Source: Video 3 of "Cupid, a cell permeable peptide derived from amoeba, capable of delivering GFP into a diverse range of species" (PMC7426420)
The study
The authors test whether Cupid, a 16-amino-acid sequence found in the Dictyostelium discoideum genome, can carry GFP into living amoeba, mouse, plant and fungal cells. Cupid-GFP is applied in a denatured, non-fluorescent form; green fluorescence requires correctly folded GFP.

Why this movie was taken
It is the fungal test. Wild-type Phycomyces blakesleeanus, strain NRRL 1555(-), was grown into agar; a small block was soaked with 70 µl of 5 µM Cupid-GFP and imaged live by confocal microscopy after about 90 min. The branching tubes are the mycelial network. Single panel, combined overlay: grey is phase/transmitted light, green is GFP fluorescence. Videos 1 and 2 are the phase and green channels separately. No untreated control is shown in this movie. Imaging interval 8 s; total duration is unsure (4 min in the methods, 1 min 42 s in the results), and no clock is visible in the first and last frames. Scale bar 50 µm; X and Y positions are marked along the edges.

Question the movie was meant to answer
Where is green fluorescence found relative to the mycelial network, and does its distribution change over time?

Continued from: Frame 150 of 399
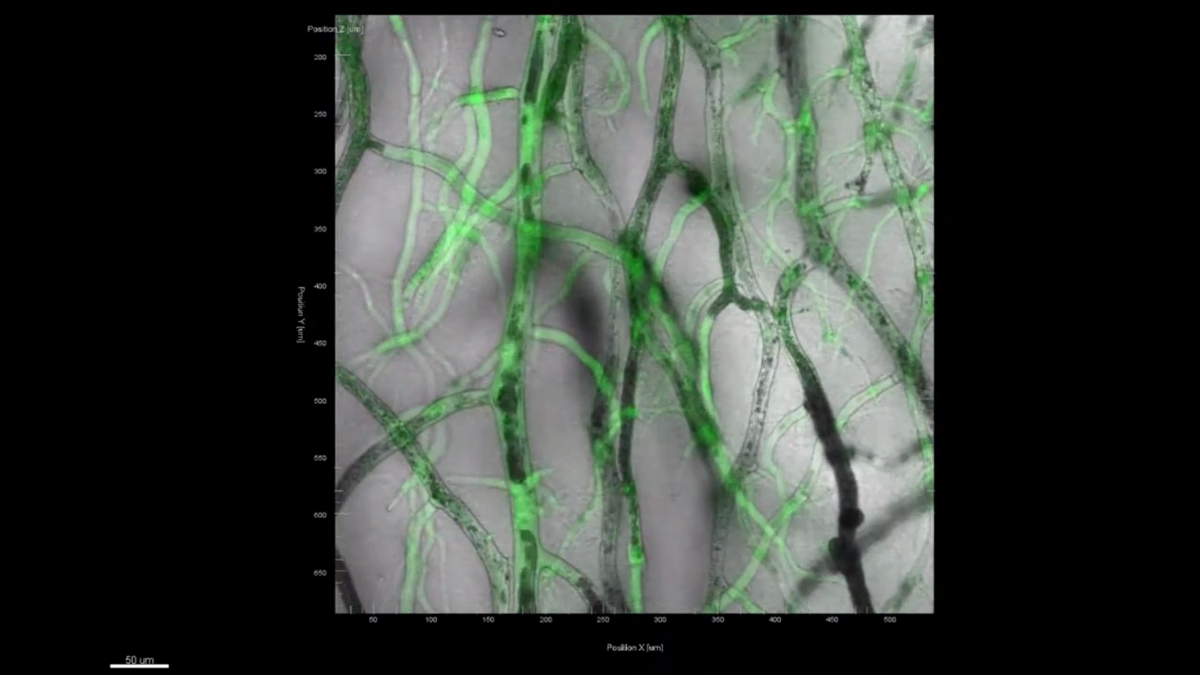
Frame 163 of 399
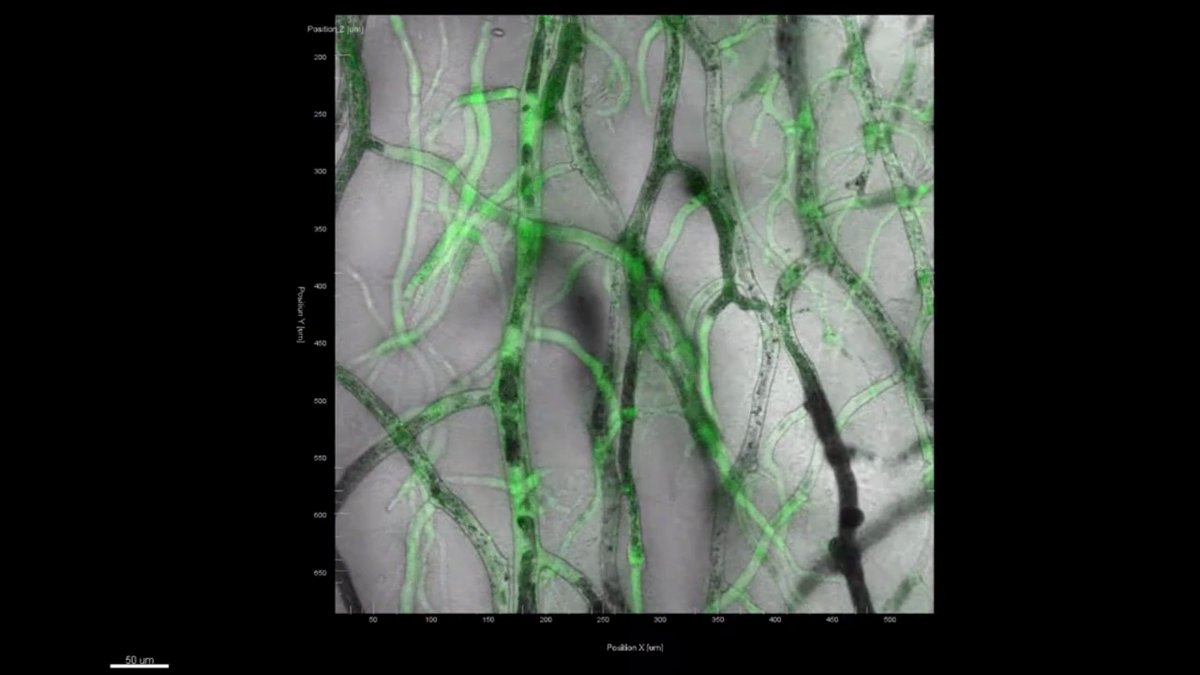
The trunk keeps moving organelle clusters toward the crossing hypha, and the train now looks broken into smaller pieces as well as packed together. The rear of the cluster train below the swelling advances roughly 15 µm without jumping. The leading end of the next body moves nearly as far, so the clear stretch between them stays similar in length, as if both ride in the same moving cytoplasm.

That following body, elongated and bent before, now appears as a compact leading piece separated from dark material behind it. It may have been a loose assembly pulled apart by uneven flow, or a bent structure turning so that one part leaves the focal plane. At the swelling the dark material changes shape and edges forward, more slowly than the material behind it, as expected in the wider tube. Small bodies pass the other way along the opposite wall, so two streams still share the trunk.

GFP-channel signal still fills the clear stretches, and no dim hypha visibly gains signal. Streaming reorganises the contents without detectable new uptake.

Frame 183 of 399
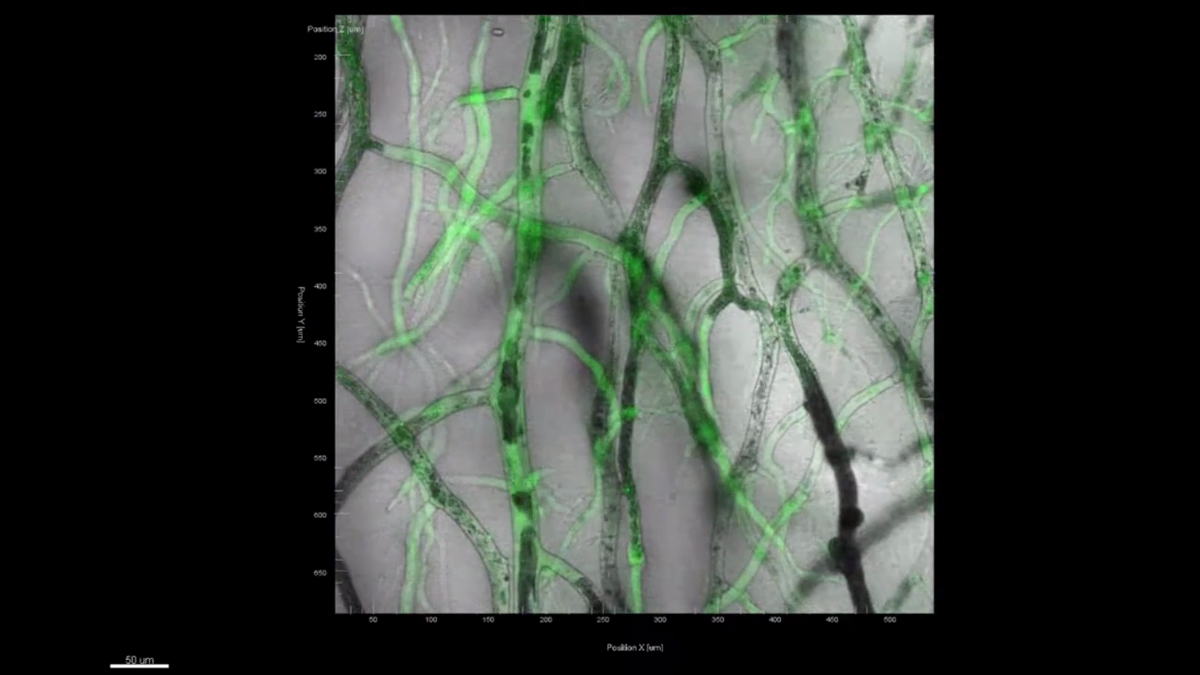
The trunk goes on streaming toward the crossing hypha, and the swelling begins to hand one dark mass over to the next. The rounded mass in the swelling creeps several micrometres forward and lengthens as it enters the narrower tube. A second mass, the rear of the train, closes up behind it, advancing roughly 15–20 µm in small steps. Material arrives faster than it moves through because the stream slows in the wider tube, and large, deformable bodies may also drag on the cortex there.

The compact body that had separated from the material behind it travels at about the train's pace and keeps its gap. It has not rejoined that material, which favours a loose assembly pulled apart over a passing tilt out of focus. Beyond the crossing, dark bodies move on in the same direction, while small bodies pass back beside the crowded swelling, so it is not plugged.

GFP-channel signal stays bright in the clear stretches, and dim hyphae show no visible gain.

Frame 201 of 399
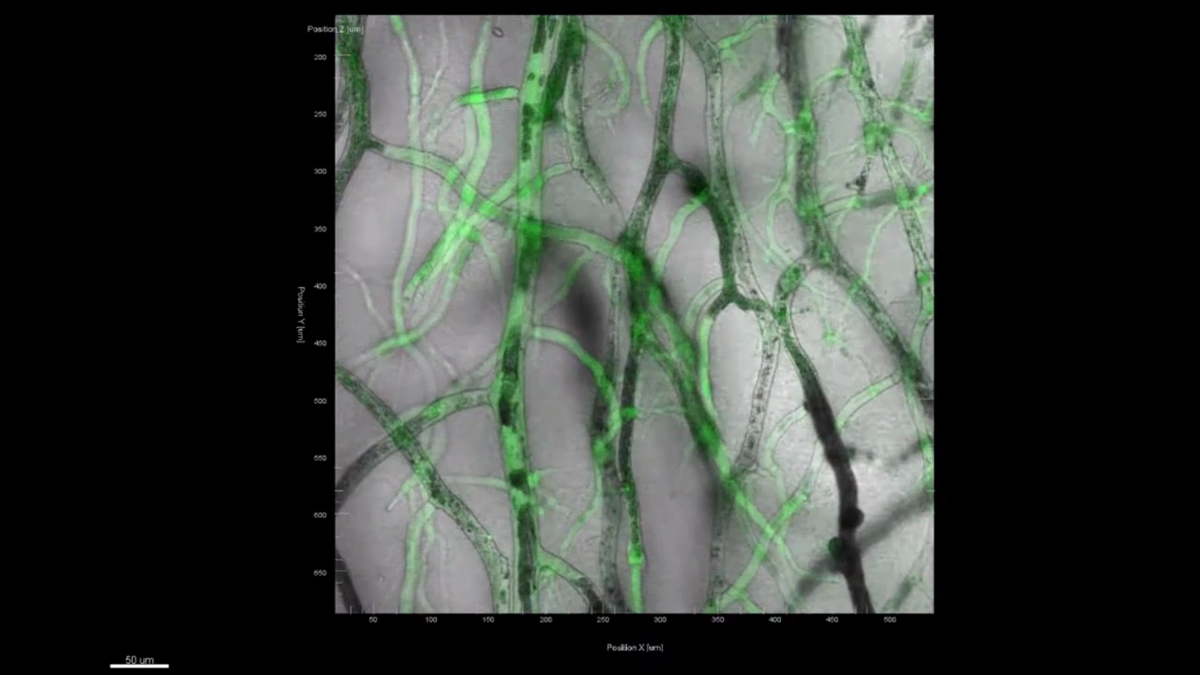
The trunk's stream toward the crossing hypha continues, and the swelling changes occupants. The rounded mass that had been in it slips out into the narrower tube, lengthening as it goes, and the mass behind it moves into its place. The rear of the train advances roughly 15 µm in small steps. The swelling therefore delays each large assembly but does not hold it, as expected if the stream simply slows where the tube is wider and soft assemblies deform as they leave.

The compact body behind moves about as far as the train's rear, keeping most of the clear gap ahead of it. Dark contents behind it advance too, as do bodies beyond the crossing. Small bodies in the clear gap keep to the opposite wall and move back the other way. Such opposed movement within one tube points to motors or a circulating flow, not a single pressure push.

GFP-channel signal remains bright in the clear gap, and no dim hypha visibly gains signal.

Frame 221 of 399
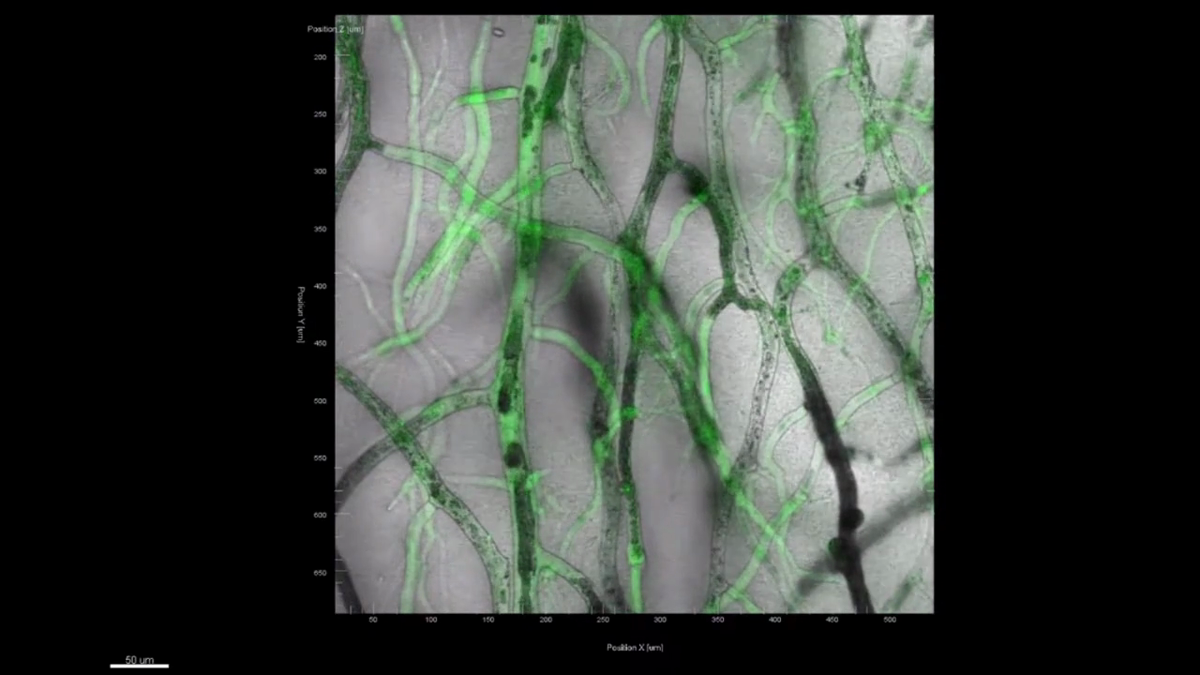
The trunk keeps streaming toward the crossing hypha, and the mass now in the swelling lags while material on both sides moves on. The compact body behind it advances roughly 20 µm in small steps and passes the fine, bright side hypha below the swelling. The dark contents behind follow at a similar pace. The mass in the swelling moves only about 10 µm, so the clear gap ahead of the compact body shortens. The mass looks elongated and distinct now that the one before it has drawn away toward the crossing.

Beyond the crossing, large bodies move on in the same direction, but another elongated body enters from the far end along the opposite wall and heads back toward the crossing. The return lane therefore carries large assemblies as well as small ones. That is hard to explain by pressure acting on the whole tube, and fits motor-driven or circulating streaming better.

GFP-channel signal surrounds the mass and fills the gaps. No dim hypha visibly gains signal.

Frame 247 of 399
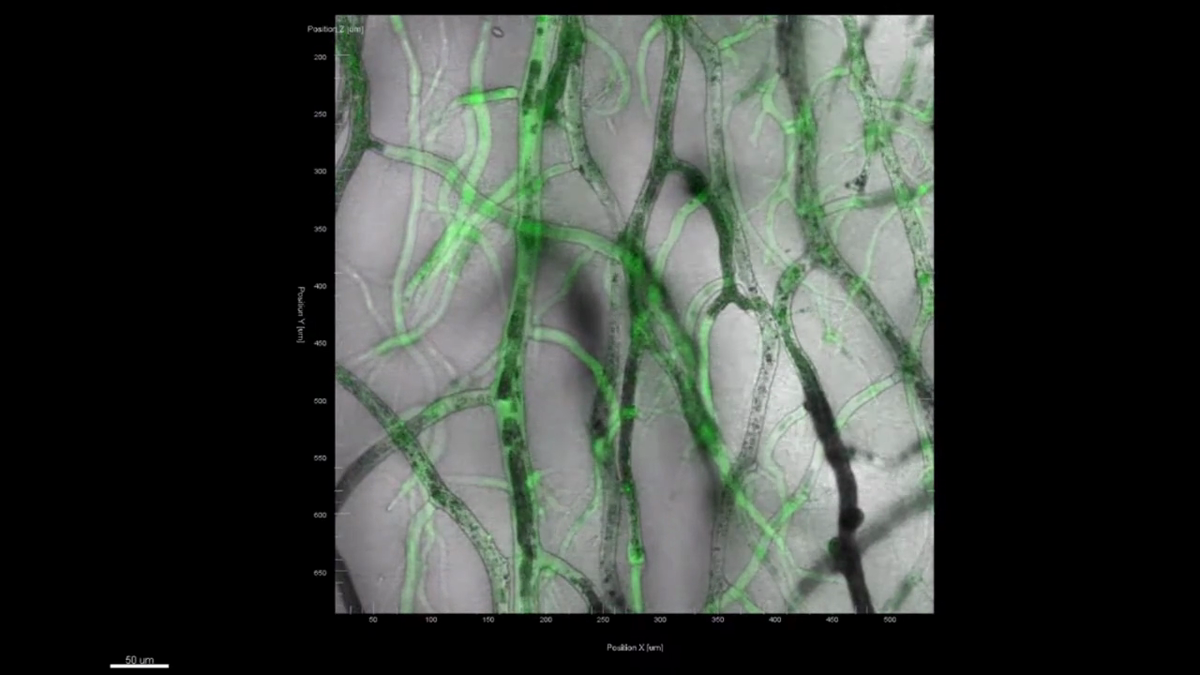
The trunk keeps streaming toward the crossing hypha, and the queue is closing up from behind as well as at the swelling. The lagging mass edges about 10 µm forward, so its rear vacates part of the swelling. The compact body advances roughly 20 µm in small steps, shortening the clear gap between them by about a third. The long dark contents behind move farther, perhaps 25 µm, and nearly close the bright interval that had separated them from the compact body. The crowding thus passes backward through the train, as it would when a stream slows on entering a wider tube.

Beyond the crossing, a large elongated body travels roughly 30 µm back toward it along the opposite wall, sliding past a cluster that moves the other way. Two opposed streams side by side in one hypha need motors or a circulating flow; pressure along the tube alone would carry both bodies in one direction.

GFP-channel signal fills the part of the swelling the mass has left, again as expected for labelled cytoplasm. The boundary at the narrow hypha's bulge holds, and no dim hypha visibly gains signal.

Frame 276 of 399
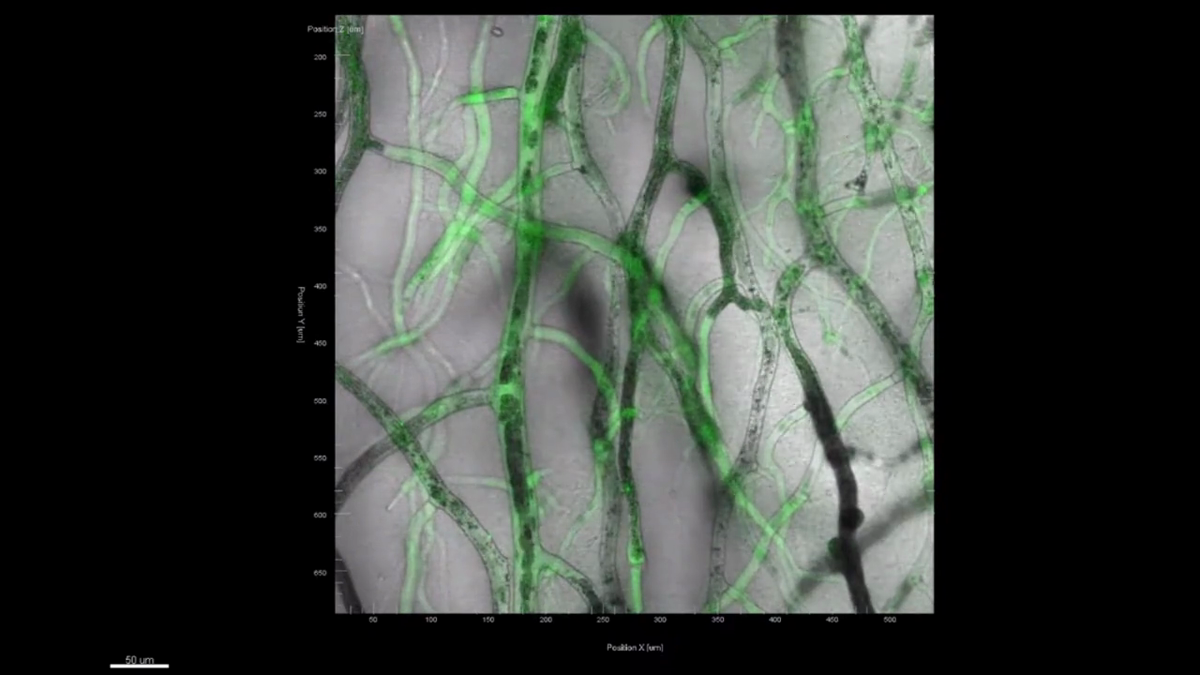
The trunk's swelling passes on its queue: the lagging mass leaves and the next body takes its place. The bright gap between them advances about 15 µm toward the crossing hypha, in small steps, shortening but not closing. The mass ahead enters the narrower tube and becomes a longer, mottled stretch, perhaps because it stretches or loosens there, although a change of depth could look similar. The compact body moves into the swelling at about the gap's pace, and dark contents follow it as a nearly continuous column. The delay is therefore a repeated slowdown, not a blockage, as expected where the tube widens.

Beyond the crossing, smaller bodies form a loose chain that draws on both streams. Some have come up past the crossing, while others, including the large returning body, are travelling back toward it along the opposite wall. The trunk's contents are thus exchanged in both directions.

GFP-channel signal travels with the cytoplasm-filled gap, supporting a location inside the tube. The boundary at the narrow hypha's bulge holds, and no dim hypha visibly gains signal.

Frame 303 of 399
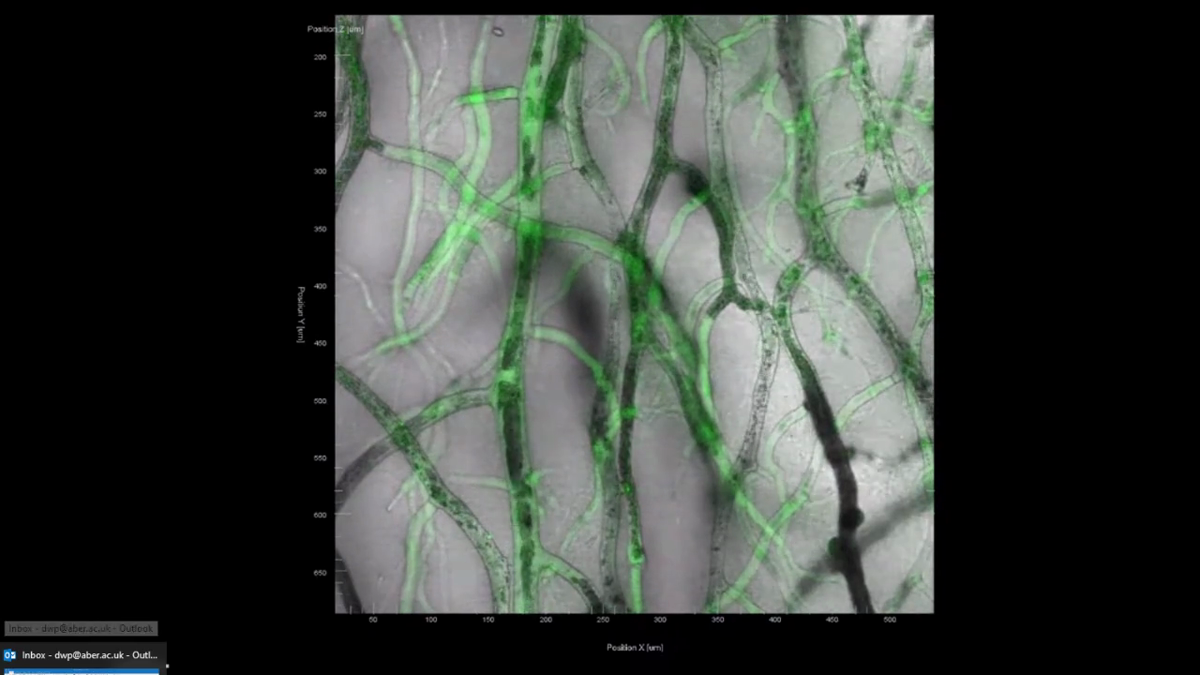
The trunk's streaming toward the crossing hypha continues, and the swelling goes on letting its queue through slowly. The bright gap ahead of the compact body advances roughly 10 µm, leaving the middle of the swelling for its forward end. It also becomes smaller as the dark column closes in behind it, probably because contents crowd where the stream slows in the wider tube.

Beyond the crossing, the loose chain is rearranged by its two opposed streams: some bodies move on, while others come back along the opposite wall and approach the crossing, with clear cytoplasm between. A desktop notification suggests that playback was screen-recorded, which further cautions against converting this motion into speed.

The GFP-channel signal moves with the shrinking gap, as expected for labelled cytoplasm. The boundaries in the curved hypha and at the narrow hypha's bulge hold, and no dim hypha visibly gains signal.

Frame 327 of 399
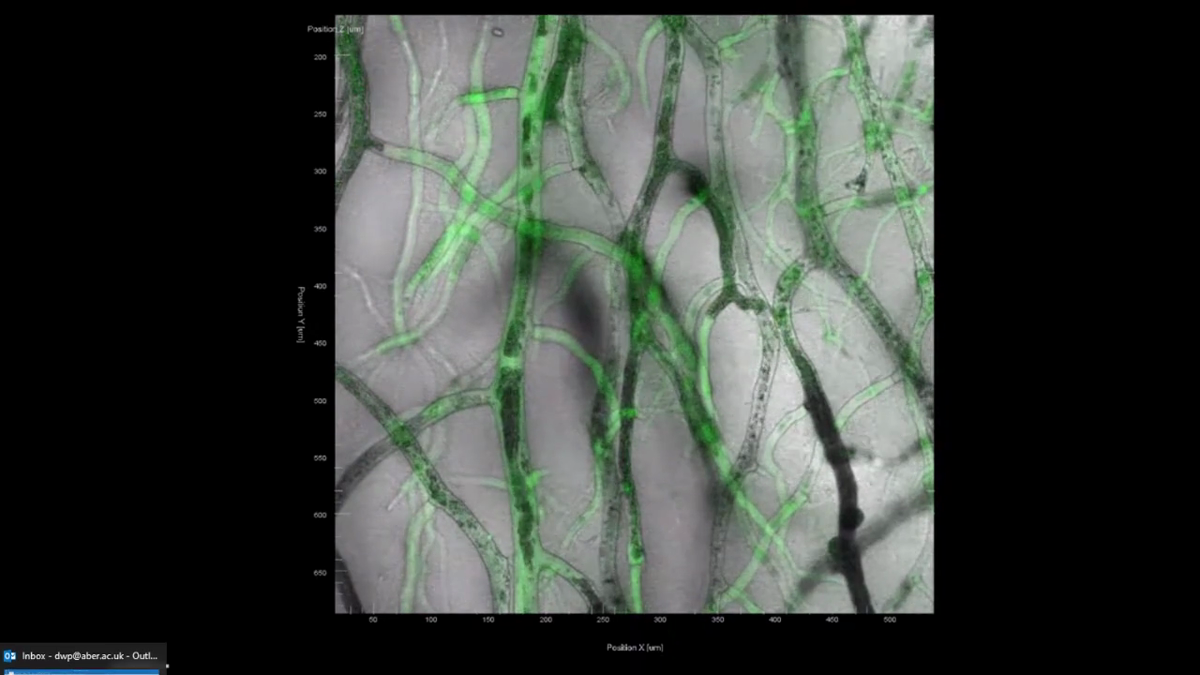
The trunk's streaming toward the crossing hypha has now carried the queued column into the swelling, and the bright gap ahead of it has moved out. That gap advances roughly 12–15 µm in small steps, and the dark column's front follows to occupy the swelling beside the side branch. The gap remains distinct, so the bodies on either side keep their order as they pass the wider stretch.

At the supply end, dark contents move up past the lower side branch and leave mostly clear, bright cytoplasm in the lowest stretch. The trunk is therefore delivering organelle clusters in batches separated by organelle-poor cytoplasm. Clear gaps that travel with the batches suggest that the cytoplasm of this lane moves with them, perhaps entrained by motor-driven organelles. Beyond the crossing, dark bodies coming back along the opposite wall have drawn nearer to it, so the return traffic continues.

GFP-channel signal brightens locally where dark contents depart, again consistent with a cytoplasmic location rather than new uptake. Dim hyphae show no clear gain.

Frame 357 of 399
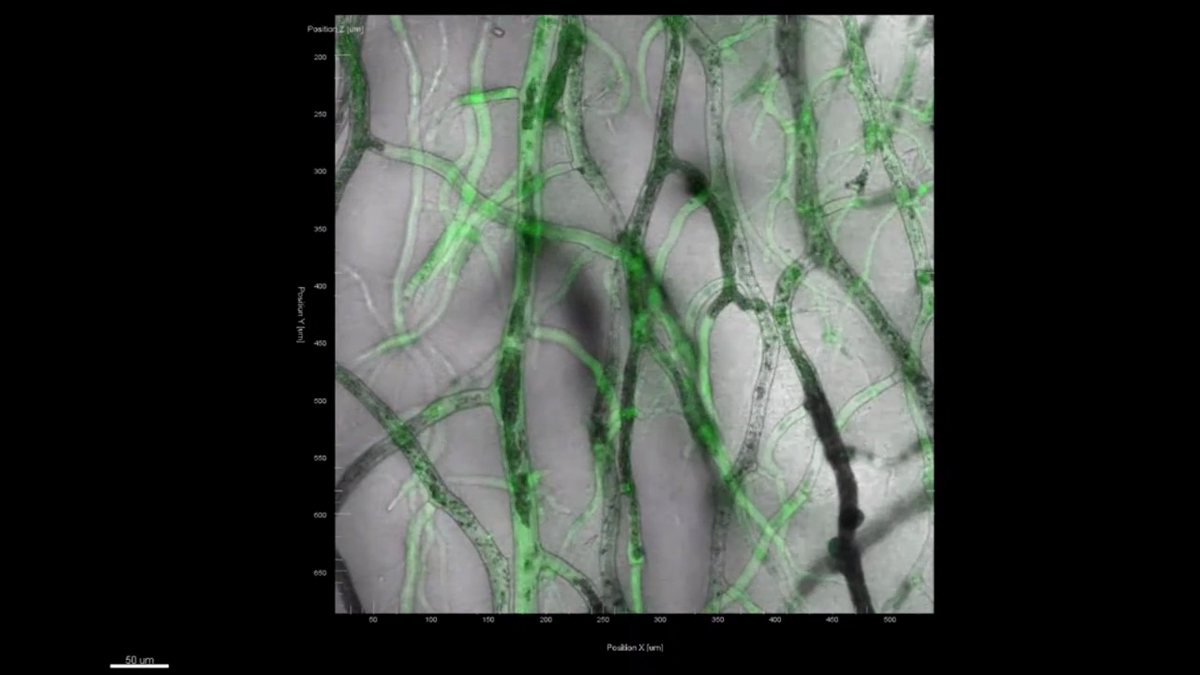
The trunk keeps streaming toward the crossing hypha, and its rear is catching up with its front. The tail of the dark organelle column advances roughly 35 µm in small steps, leaving clear, bright cytoplasm behind it near the lower side branch. The gap at the column's head moves only about 15–20 µm and loses some of its contrast. The column is therefore shortening again as it enters the swelling, as expected where the stream slows in a wider tube; drag on large assemblies could add to this.

Beyond the crossing, an elongated dark body moves on by roughly 30 µm, leaving a clearer stretch behind it, while dark material from the return lane reaches the crossing and passes back into the nearer trunk. Delivery there is still in batches, and it runs both ways.

GFP-channel signal fills the cleared stretches, so this brightening again probably reflects displaced contents. Some fine side hyphae look clearer, but their outlines sharpen too, so a slight focus shift is likelier than new uptake. The sharp boundary in the curved hypha holds.

